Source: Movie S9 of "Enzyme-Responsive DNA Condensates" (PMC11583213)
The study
The authors build cell-free, membrane-less droplets (condensates) from four-armed DNA nanostars. Each nanostar carries a single-stranded DNA anchor that can bind complementary nucleic-acid strands. They study how such strands, and enzymes that cut or modify them, behave in the condensates over time.

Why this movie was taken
It follows loading without enzyme. Three fluorescent RNA strands of different length, all able to bind the same anchor, are added together (200 nM each) to preformed condensates (200 nM nanostars and anchors) at 30 °C. Blue: 14 nt RNA (Atto 550). Yellow: 25 nt RNA (Atto 647). Magenta: 40 nt RNA (Atto 488). Brightness reports the amount of labelled strand, bound or free. Panels, left to right: bright field, blue, yellow, magenta, and what appears to be the fluorescence overlay. Epifluorescence imaging; the printed clock runs from 0 to 100 min over 51 frames (about 2 min apart if evenly spaced). Scale bar 10 µm.

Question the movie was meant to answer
How does the distribution of each of the three RNA strands in and around a condensate change over time, if at all?

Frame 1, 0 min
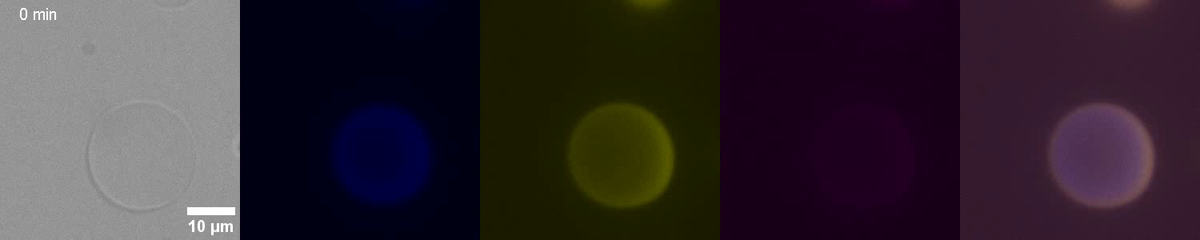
The system is a cell-free droplet about 23.5 µm across, probably a liquid-like network of four-armed DNA nanostars held together by weak, reversible contacts between arm ends. No membrane encloses it, so RNA can enter through the water-filled mesh (about 8 nm in another nanostar liquid, PMC10275875) and base-pair with the single-stranded anchors. Three RNAs totalling 600 nM compete for 200 nM anchors, so not all can be bound if each anchor holds one strand. Short strands should diffuse in faster, whereas longer ones may pair more stably and could later displace them; with no enzyme present, any redistribution should reflect diffusion, binding and exchange.

Loading is already under way at clock zero, which therefore probably falls slightly after mixing. The 14 nt RNA occupies most of the droplet, with a slightly dimmer centre. The 25 nt RNA is also inside but is strongest at the periphery, especially along one side, and the overlay shows it dominating an outer rim around the 14 nt-rich interior. Its visible signal in the surroundings suggests unbound strand, although camera background may contribute. The 40 nt RNA is barely enriched, perhaps because it enters slowly, but dye brightness and display scaling prevent comparing amounts between strands.

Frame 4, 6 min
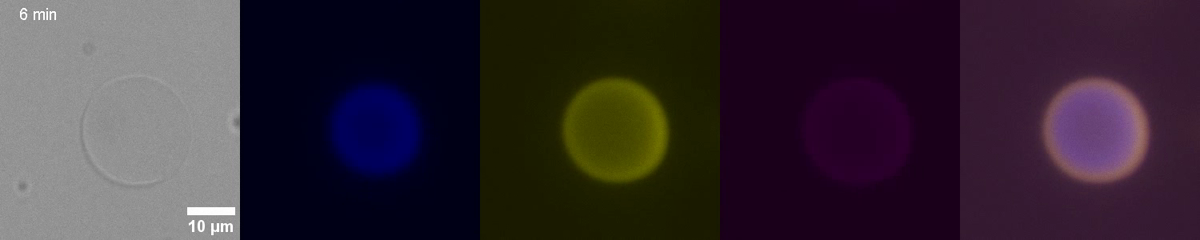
The condensate is still loading while its RNAs begin to sort into layers. The 14 nt signal roughly doubles at the centre and its dim middle partly fills in, yet in the outermost 1-2 µm it stops rising and then dips slightly. Its half-maximum width therefore falls from about 21.5 to 19.5 µm inside an outline of nearly constant size. Most of that narrowing comes from the interior gaining strand, so loss from the margin is only beginning. Meanwhile the 25 nt rim brightens and thickens around the whole circumference, and the 40 nt RNA rises faintly, reaching the outer edge with a slightly dimmer middle.

Probably the longer strands, which can form more base pairs with the anchor, are claiming the periphery and displacing 14 nt RNA there. Both released and newly arriving 14 nt strands can bind free anchors deeper inside, explaining a smaller but brighter core. Bound anchors would slow the longer strands' inward spread, producing a moving front rather than uniform mixing. This fits the earlier idea of displacement, although binding itself is not directly seen and out-of-focus light blurs the layer boundaries.

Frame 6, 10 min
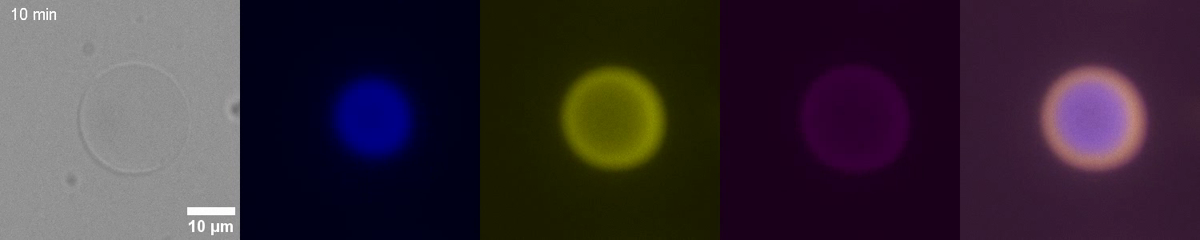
The 14 nt RNA is being pushed inward and concentrated as the 25 nt RNA takes over more of the periphery. The 14 nt core narrows from about 19.5 to 17 µm, and its signal now clearly falls near the edge, while the condensate outline stays near 24 µm. The core also brightens and its dim centre nearly fills in. The whole condensate's 14 nt signal still rises by about a fifth, so the retreating strand is not simply escaping: released strands probably rebind free anchors deeper inside, and more 14 nt RNA is still arriving from outside. The 25 nt layer brightens and widens inward to match, as expected if it displaces the shorter strand anchor by anchor.

The 40 nt RNA keeps rising slowly, strongest toward the edge. Its signal reaches slightly farther out than the 25 nt signal, and the overlay's outermost fringe is turning 40 nt-rich. This may be the start of a second displacement, with the 40 nt RNA replacing the 25 nt RNA, but the offset is small enough that focus or colour-dependent blur could contribute.

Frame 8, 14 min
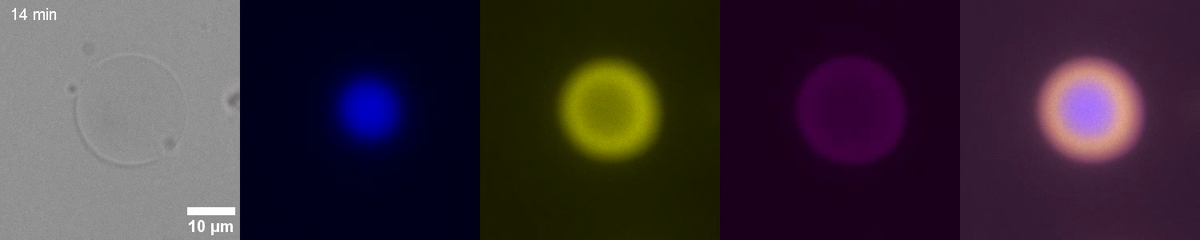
The RNAs are now arranging into three concentric zones, with the 25 nt front still driving the 14 nt RNA inward. The 14 nt core narrows from about 17 to 15 to 12.5 µm, while the condensate stays near 24 µm. It brightens again and now peaks at its centre, consistent with strands still binding deeper inside. Summed over the condensate, however, its signal peaks at about 12 min and has begun to fall by 14 min, so net escape is now overtaking uptake.

The front's radius shrinks faster than before. If the core is roughly spherical, it gave up a similar volume in each of the last two four-minute intervals, so a steady supply of longer strand, filling inner shells with ever fewer anchors, could explain the speed-up. In another kind of DNA condensate, a binding front that moved at constant speed also accelerated at the end, as it converged from all sides (PMC12373509).

The 25 nt layer brightens and widens inward, but it stops gaining near the condensate edge and dips slightly in the outermost micrometre, where the 40 nt RNA keeps rising and leaves a broader 40 nt-rich fringe. A fixed colour offset should not grow, so this strengthens the case that the slowly accumulating 40 nt RNA is displacing the 25 nt RNA, although focus drift remains possible.

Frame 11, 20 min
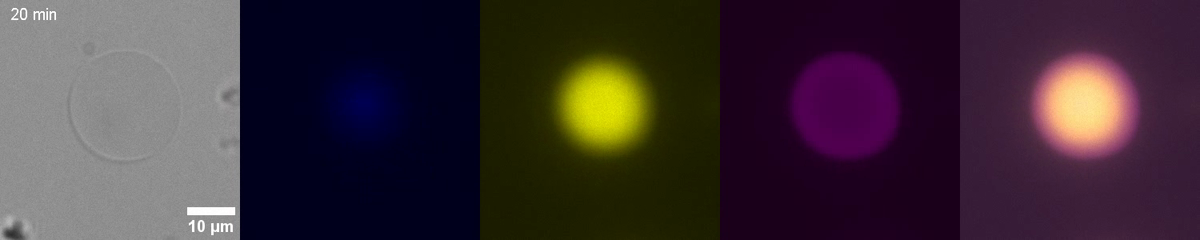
The condensate is completing its first exchange, as the 25 nt RNA takes the centre and most of the 14 nt RNA leaves. The 14 nt core shrinks from about 12.5 to 10.5 to 9 µm, then loses its sharp boundary; at 20 min a broad central glow remains, with about 30% of the peak brightness seen at 14 min. The core no longer closes faster with time, and its volume now falls more slowly than before 14 min, though blur keeps a small core looking wide.

Unlike before, this strand now dims as it shrinks, probably because few free anchors remain deeper inside and released strands diffuse out. The 14 nt signal of the surroundings creeps up at the same time, which fits release into the bath and argues against bleaching as the main cause.

The 25 nt ring closes into a filled core, brightest at its centre. Its outer boundary retreats while the 40 nt RNA brightens, strongest toward the edge, and the condensate stays near 24 µm. The 25 nt RNA is thus repeating the 14 nt pattern, strengthening the case for a second, slower displacement by the 40 nt RNA.

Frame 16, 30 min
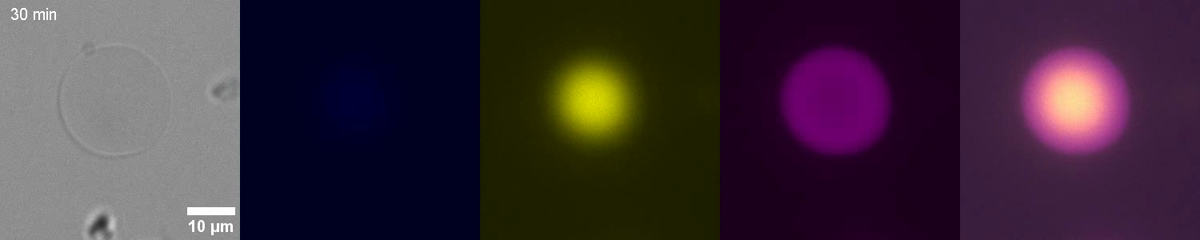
The condensate is now in its second exchange, with the 40 nt RNA taking over from the outside as the 25 nt RNA loses ground. The 14 nt signal drops to a weak remnant by 22-24 min, then has the same width as the 25 nt core and fades slowly with it. A few 14 nt strands may still share the anchors there, or a little 25 nt signal may leak into that channel. The surroundings' 14 nt signal rises further and levels off by about 26 min, consistent with released strand collecting in the bath. The 25 nt core narrows from roughly 16.5 to 13.5 µm at half-maximum, while the 40 nt RNA brightens out to the condensate edge, keeping a slightly dimmer middle.

The 25 nt centre brightens until about 22-24 min, then fades. With little 14 nt RNA left to displace, released 25 nt strands probably find few open anchors deeper inside and must leave through the 40 nt-rich shell. Bleaching, or less fluorescent depth as the core shrinks, could add to the fading, but neither explains the 40 nt gain.

This front moves more slowly than the first and has a softer edge. Slow entry of the 40 nt RNA could set the pace: in a companion movie with that strand alone, a condensate of about 20 µm needs roughly 50 min to lose its dim centre. Slower exchange and out-of-focus light may also contribute.

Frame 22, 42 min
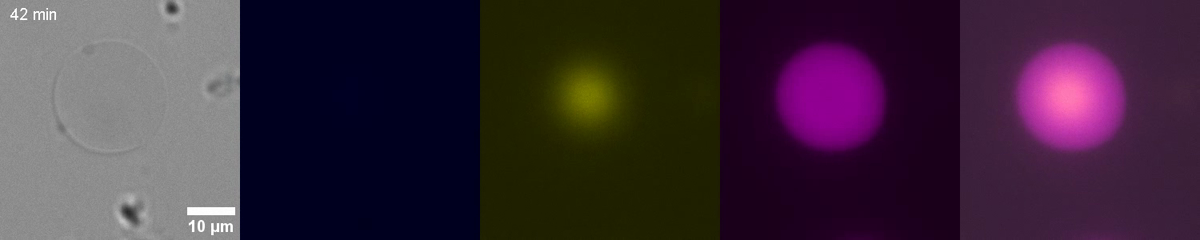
The 40 nt RNA is now taking the condensate's interior from the 25 nt RNA. The 25 nt core narrows from roughly 13.5 to 11 µm at half-maximum and its centre dims steadily to about half, while the 40 nt RNA brightens throughout and its dimmer middle fills in. The condensate outline is about 24.5 µm, marginally wider than at the start, and the last trace of 14 nt RNA fades into background by about 40 min.

A smaller core puts less fluorescent depth under the microscope, but that alone would dim the centre by only about a fifth. The core is therefore probably losing strand throughout: 40 nt RNA mixes in ahead of a broad front, and released 25 nt strands find few open anchors and diffuse out. The surroundings' 25 nt signal edges up slightly as the core fades, which fits release better than bleaching, as does the matching 40 nt gain. The two strands were added in equal amounts, so this takeover supports more stable pairing by the longer one, with 200 nM 40 nt RNA nominally enough to fill every anchor.

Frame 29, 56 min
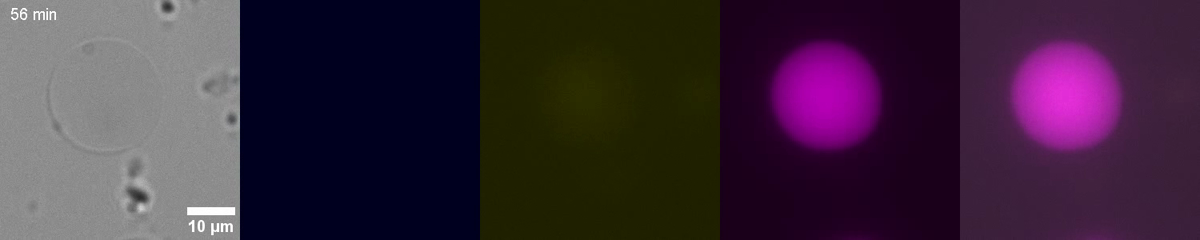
The condensate is completing its second exchange: the 40 nt RNA fills the centre and the 25 nt RNA is almost entirely expelled. The 25 nt core loses most of its brightness by about 52 min, leaving only a faint glow through 56 min. It fades in place, holding a width of about 11 µm until 48 min and then spreading into a broad glow across most of the droplet, rather than closing toward a point as the 14 nt core did. This supports a broad exchange zone, with 40 nt strands already mixed through the core replacing the remaining 25 nt strands there. The leftover glow could be a few strands still bound or unbound strand in the mesh.

The 40 nt RNA meanwhile brightens and now peaks gently at the centre, as expected in epifluorescence for a nearly uniformly filled sphere, which is thickest in the middle. The condensate outline reaches about 24.7 µm, some 5% wider than at the start. Binding of long, charged strands may swell the network slightly, as complementary strands do much more strongly in another DNA condensate (PMC12373509), although flattening or focus could contribute. The nanostar network thus shows no visible disruption after both exchanges. The surroundings show no further 25 nt rise in this interval, when little strand remained to be released.

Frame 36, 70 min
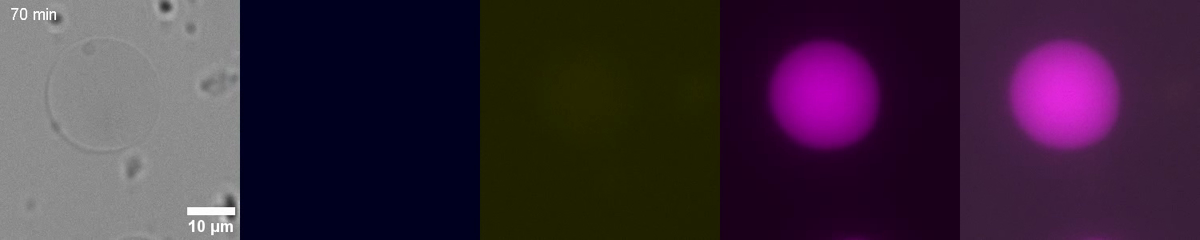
The condensate has settled into a near-steady state in which the 40 nt RNA is almost the only labelled strand inside. Its signal rises by only about 3% over these 14 minutes and keeps the same gentle central peak, while the leftover 25 nt glow fades further, to a trace just above background. The last 25 nt strands are probably being replaced or diffusing out of the mesh, although bleaching could contribute.

The plateau could mean that the anchors are nearly full, that the bath has run low on 40 nt RNA, or both, since the two were added in equal amounts. Uptake balancing bleaching could also hide small changes.

The displaced 14 and 25 nt strands should still be in the surrounding bath, yet neither visibly returns. In a companion movie with RNase H, which cuts RNA paired to DNA, the shorter strands do refill a condensate as the 40 nt signal falls, so they appear to be kept out here by the 40 nt strand rather than lost. That supports the 40 nt-bound state being the more stable one, rather than a passing stage set by how fast each strand arrives. The condensate keeps its round outline at about 24.7 µm, so its slight widening has also stopped.

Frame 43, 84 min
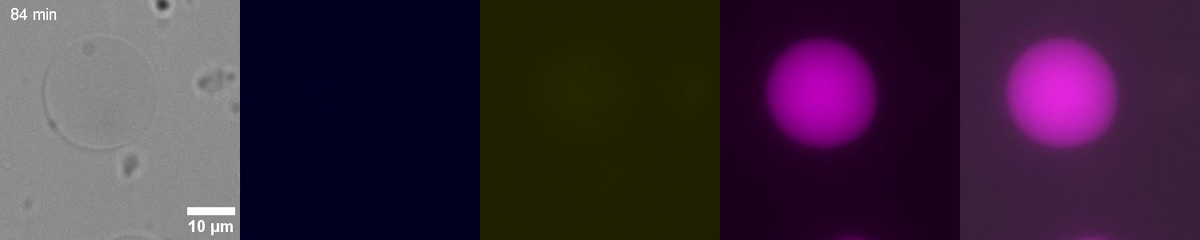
The condensate has not visibly changed: the 40 nt RNA remains the dominant strand inside, with the same brightness and gentle central peak. The 14 nt RNA stays absent, and the 25 nt RNA remains a trace at the edge of detection. The droplet is still round and about 24.7 µm across.

Having stayed steady for nearly half an hour, this is probably the end state of the competition rather than a pause, although a very slow drift would be hard to see. The constant 40 nt signal also argues against substantial bleaching of its dye or loss of strand, unless continued uptake happens to balance them. Steady brightness does not mean the bound strands are fixed in place: 40 nt strands could still swap with one another, which would leave the signal unchanged. Without an enzyme to cut or modify the RNA or anchors, nothing visibly drives the system away from this state.

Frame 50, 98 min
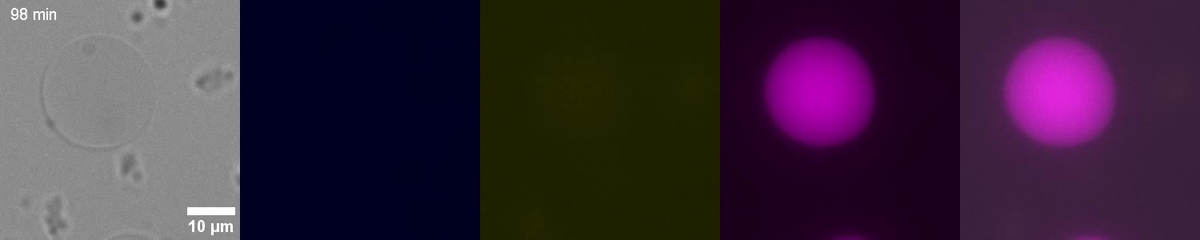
The condensate stays in its end state, with no visible redistribution: the 40 nt RNA keeps the same brightness and gentle central peak, the 14 nt RNA remains absent, and the 25 nt RNA persists as a faint glow inside the droplet, about 3% of its earlier peak and declining only very slowly. That remnant could be a few strands still bound or unbound strand in the mesh. The droplet is still round and about 24.7 µm across, so the nanostar network has carried the whole exchange without visible damage.

This steadiness, now about 40 minutes long, strengthens the view that the layers were transient. Faster-arriving short strands probably took the anchors first, then longer, more stably paired strands replaced them from the edge inward, 14 to 25 to 40 nt. Arrival and exchange rates would set the passing pattern, and binding stability the final one. The movie alone cannot show how many bases each strand pairs with the anchor, and each length carries a different dye, so length as the cause remains an inference.

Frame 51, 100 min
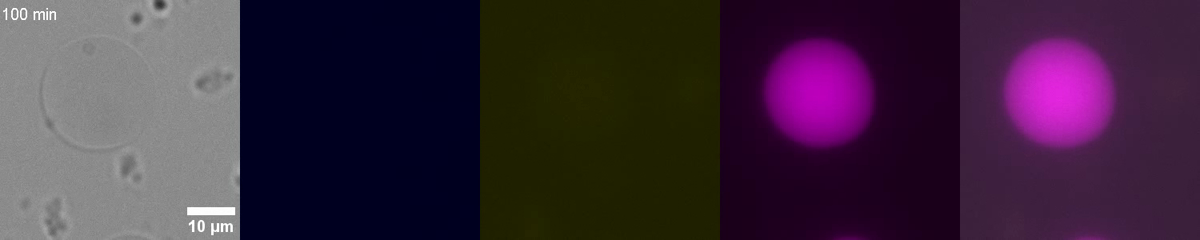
The condensate ends the movie unchanged: the 40 nt RNA fills it with the same brightness and gentle central peak as two minutes earlier, the 14 nt RNA is absent, and the 25 nt RNA is down to a bare trace. The round outline also holds. Two more minutes add little beyond confirming that the exchange has stopped producing visible change.

The images show that the 40 nt RNA has replaced the other labelled strands, not how many anchors it fills: some could be empty, since the plateau might also reflect a bath depleted of 40 nt RNA.

So without enzyme, the layers are passing stages of loading and exchange, and the system relaxes to an interior dominated by a single strand, probably because the longest strand pairs most stably with the anchor.

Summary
DNA nanostars form a membrane-less, permeable network whose single-stranded anchors bind RNA. Three RNAs, 600 nM in total, compete for 200 nM anchors. At 0 min the 14 nt RNA occupies most of the condensate, the 25 nt RNA is strongest at the periphery and the 40 nt RNA is barely enriched. By 14 min they form concentric zones: a 14 nt core, a 25 nt layer and a faint 40 nt-rich fringe. The 14 nt core brightens as it shrinks, then dims to a broad glow by 20 min as the 25 nt RNA fills the centre. The 40 nt RNA then advances from outside. The 25 nt core narrows and fades, is mostly gone by 52-56 min, and is a trace by 70 min. The 40 nt signal then stays steady to 100 min. The condensate stays round and its outline widens only from about 23.6 to 24.7 µm, mostly before 56 min, so it was mainly the RNA that redistributed, perhaps with slight swelling. Probably, longer strands arrive more slowly but pair more stably, displacing shorter ones through strand exchange. In companion movies, the 14 or 25 nt RNA alone fills a condensate and is retained for 2 h, so their loss here points to competition.

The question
The distribution changes strongly, and differently for each RNA. The 14 nt RNA goes from filling most of the condensate to a shrinking core (0-14 min), to a weak remnant by 22-24 min that shares the 25 nt core and is gone by about 40 min. The 25 nt RNA goes from rim to ring (14 min), to filled core (20 min), to a fading core (42 min), then a trace (70 min) that is still faintly detectable at the end. The 40 nt RNA rises from barely visible, edge-first, to fill the condensate by about 56 min, and stays to 100 min. Around the condensate, the 14 nt signal rises until about 26 min and the 25 nt signal edges up until about 42 min, consistent with release into the bath, although both changes are small and background could contribute. The movie shows one condensate, and does not directly show binding or prove length as the cause.

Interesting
First, the 14 nt core brightens while shrinking (0-14 min), suggesting that displaced strands rebind free anchors deeper inside. The condensate's total 14 nt signal also nearly doubles by 12 min, so fresh uptake contributes as well. I am confident of the brightening, less so of how it divides between the two. Confocal imaging with pre-filled anchors would test it: no brightening should occur if no free anchors remain.

Second, the first front closes inward with accelerating radius until 14 min, roughly fitting constant volume loss, then slows and blurs, whereas the 25 nt core mostly fades in place after about 40 min. The first exchange may be limited by strand supply and the second by slow 40 nt entry: alone in a companion movie, the 40 nt RNA takes about 50 min to fill a condensate's centre. Confidence is moderate, because blur softens the fronts. Varying RNA concentration and droplet size, with confocal imaging and FRAP, would separate these.

Third, the 40 nt state holds for about 40 minutes without visible return of shorter strands, suggesting an equilibrium preference, though slow release could trap it. In a companion movie with RNase H, the shorter strands do refill a condensate as the 40 nt signal falls, so the 40 nt strand probably keeps them out. Confidence is moderate. Starting from 40 nt-loaded condensates and adding excess shorter RNA would test it, while swapping dyes would check that length, not label, sets the order.

